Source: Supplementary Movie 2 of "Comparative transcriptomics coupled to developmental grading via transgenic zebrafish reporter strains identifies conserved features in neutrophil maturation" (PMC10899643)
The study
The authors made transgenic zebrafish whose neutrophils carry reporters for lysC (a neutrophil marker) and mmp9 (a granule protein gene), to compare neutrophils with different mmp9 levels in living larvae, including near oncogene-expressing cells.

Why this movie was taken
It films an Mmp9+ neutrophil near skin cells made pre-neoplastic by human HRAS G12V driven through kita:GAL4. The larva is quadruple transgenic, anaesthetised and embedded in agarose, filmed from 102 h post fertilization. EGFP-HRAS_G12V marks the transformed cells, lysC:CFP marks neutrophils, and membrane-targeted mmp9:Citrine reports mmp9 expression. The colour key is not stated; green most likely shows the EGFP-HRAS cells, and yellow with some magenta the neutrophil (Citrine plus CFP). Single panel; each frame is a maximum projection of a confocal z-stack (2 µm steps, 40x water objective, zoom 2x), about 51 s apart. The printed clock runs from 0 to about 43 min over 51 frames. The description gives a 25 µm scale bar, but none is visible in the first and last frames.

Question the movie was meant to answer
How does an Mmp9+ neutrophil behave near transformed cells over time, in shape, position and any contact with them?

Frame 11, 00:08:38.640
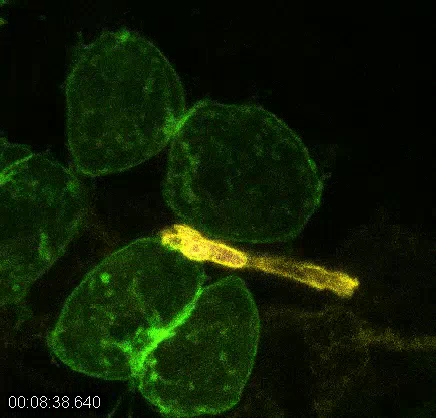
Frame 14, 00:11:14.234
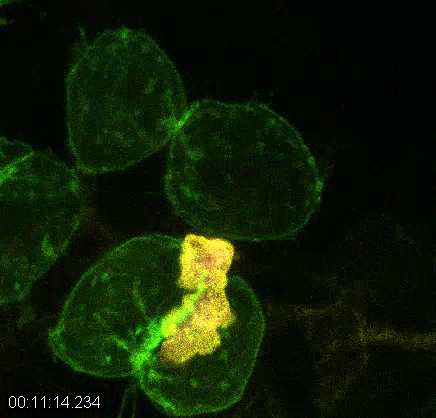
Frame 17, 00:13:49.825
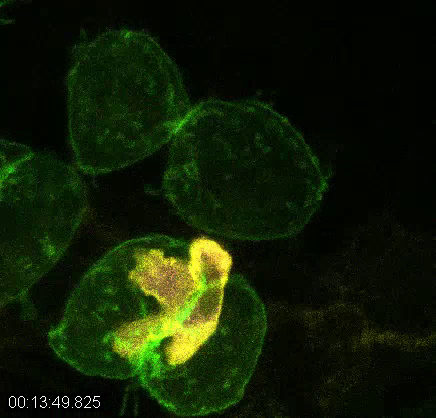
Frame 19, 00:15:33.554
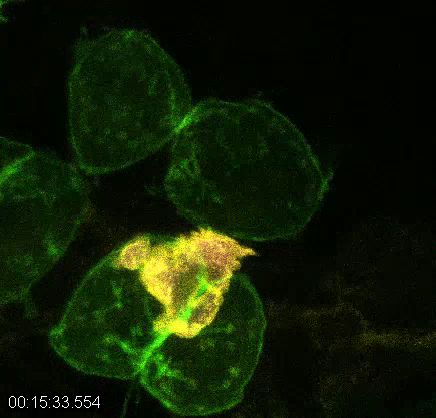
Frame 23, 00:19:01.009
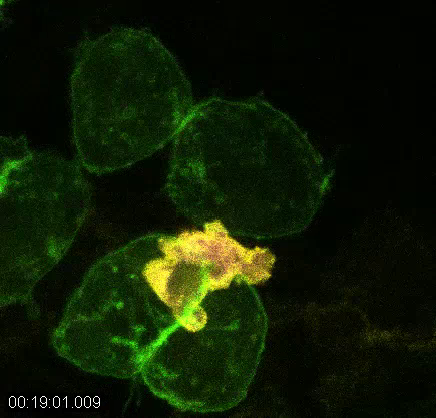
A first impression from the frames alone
The neutrophil narrows at nearly the same tissue position on entry and on exit. Seen: on the way in (8:38-9:30) the neutrophil has a waist, with a sharp step from bright front to dim tail. On the way out (from 20:44) a waist forms at nearly the same place beside the lower-right cell and stays there while cytoplasm, the oval and the rear pass it. In between the waist is lost and the cell takes quite different shapes. Inference: a neck that returns to one tissue position suggests a fixed, unlabelled constriction, such as a pore between skin cells or a step between tissue layers, rather than a neck made by the neutrophil. It could set both the route and the slow exit. The visible HRAS outlines do not pinch the cell fully at this point.

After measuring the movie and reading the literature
Neutrophil narrows twice at nearly one place
In one movie of one fish larva, an immune cell streamed into, and mostly back out of, a cluster of oncogene-bearing skin cells through narrowings about 14 pixels apart that stayed nearly fixed in the tissue, but what caused them, and whether it was one opening, cannot be told from flattened images.

What cannot be tested comes first: the movie is a flat projection with one neutrophil, one entry and one incomplete exit, so the cause of the narrowing and any pore remain unproven. The test I could run on the simplest cause, pinching by the visible HRAS cells, came out against it.

A neutrophil rich in Mmp9 reporter lies outside a group of HRAS-expressing skin cells, slips in, spreads over two of them, then mostly moves out. After correcting about 14 px of drift, a step from broad bright front to thin dim tail stays at s = -9 to -6 in 3 of 3 entry frames, while the share still outside falls from 0.71 to 0.29. On exit a neck stays at s = -15 to -22 in 13 of 13 frames (24-36), while the share outside rises from 0.34 to 0.87. So on both passages the cell flows through a narrowing that is nearly fixed in the tissue. The positions differ by 14 px, or 9 px against the faint background layer. The reader's "nearly the same" is fair; the statement that the rear passes is not, as 13-20% of the area is still inside at the end.

The neck lies near the narrowest part of the gap between two HRAS cells, about 29-34 px. Yet the exit neck stays 7-15 px clear of the upper outline in 13 of 13 frames, and the entry thread is clear of both outlines in 3 of 3. The reader was right that these outlines do not fully pinch the cell. Unlabelled neighbours or a change of depth near the gap are the likeliest additions, by inference.

A single pore for both passages is possible but weakly supported. The thread is 5.5-12 px wide and the neck 24-33 px; in frames 4-5 the cell covers the spot at 40-51 px without a waist; the exit neck weakens from frame 34 and is lost after 36; and stationary notches occur elsewhere in this cell.

The other movies give 0 of 2 measured repeats: Movie 3 is slow and coarse, and Movie 1 shows shifting waists. The paper's text, Fig. 2, Supplementary Fig. 2 and supplements do not discuss the route. Immune cells using pre-existing holes beside HRAS clones are published (PMC6581915), as is squeezing between keratinocytes (PMC12140350). What is left is one cell narrowing at nearly one place both ways.

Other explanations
1) One fixed unlabelled opening or layer step used both ways (about 20%). For: flow through a nearly fixed narrowing on both passages; visible outlines do not pinch the cell; offset falls from 14 to 9 px when aligned to the background layer; upper edge of thread and of neck lie at similar depth across the axis (t -4 to 0 and -6 to +1). Against: width 5.5-12 px on entry, 24-33 px on exit; offset 10 px across the axis; frames 4-5 cover the spot at full width.
2) Neck made by the neutrophil (about 15%). For: equally stationary notches near s +30 (frames 1-6) and +88, +113 (late) where it is not translocating; exit neck fades and is lost after frame 36. Against: most of the cell passes the neck while it stays put.
3) Two unrelated narrowings that happen to lie close (about 20%). A 14 px offset on a cell spanning about 200 px with several notches is not rare (inference, no formal test).
Drift is real but corrected; frame differences show no duplicate frames. Projection and 2 µm z-steps may add to the brightness step.

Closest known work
PMC6581915 (opened, passages read) is nearest: zebrafish HRAS pre-neoplastic skin clones, where macrophages pass pre-existing holes in the collagen I/basement membrane layer beside a clone in 5-30 min and neutrophils squeeze through collagen at the myoseptum; holes 1-4 µm. Differs: matrix is labelled and holes are shown; no same-cell return through one site in the passages read.
PMC12140350 (opened, passages): neutrophils in larval zebrafish epidermis push a protrusion and then the body between keratinocytes, deforming them. Differs: no HRAS cells.
PMC3001901 (opened, passages): long contacts and tethers between leukocytes and HRAS cells, narrow rear. Differs: no fixed neck.
PMC6456621, PMC8437435 (search openings only): preferred crossing sites in vessel walls.
Left as new: one neutrophil narrowing at nearly one tissue place on the way in and out, n = 1, cause unknown.

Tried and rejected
My first explanation, that the visible throat between HRAS outlines moulds the exit neck, was tested by clearance and dropped as sufficient: the neck is 7-15 px off the upper outline in 13 of 13 frames. Plain phase correlation on the lower-right region locked onto y = 0 and was replaced by masked correlation. Threshold 100 loses the thin tail. Notch stationarity alone was rejected as proof because notches elsewhere are also stationary. Some gap readings are contaminated by neutrophil signal (frames 9-11 left of s = -20), so clearances used outlines from frames 7-9 for entry and 16-18 for exit, aligned; uncertainty is a few px.

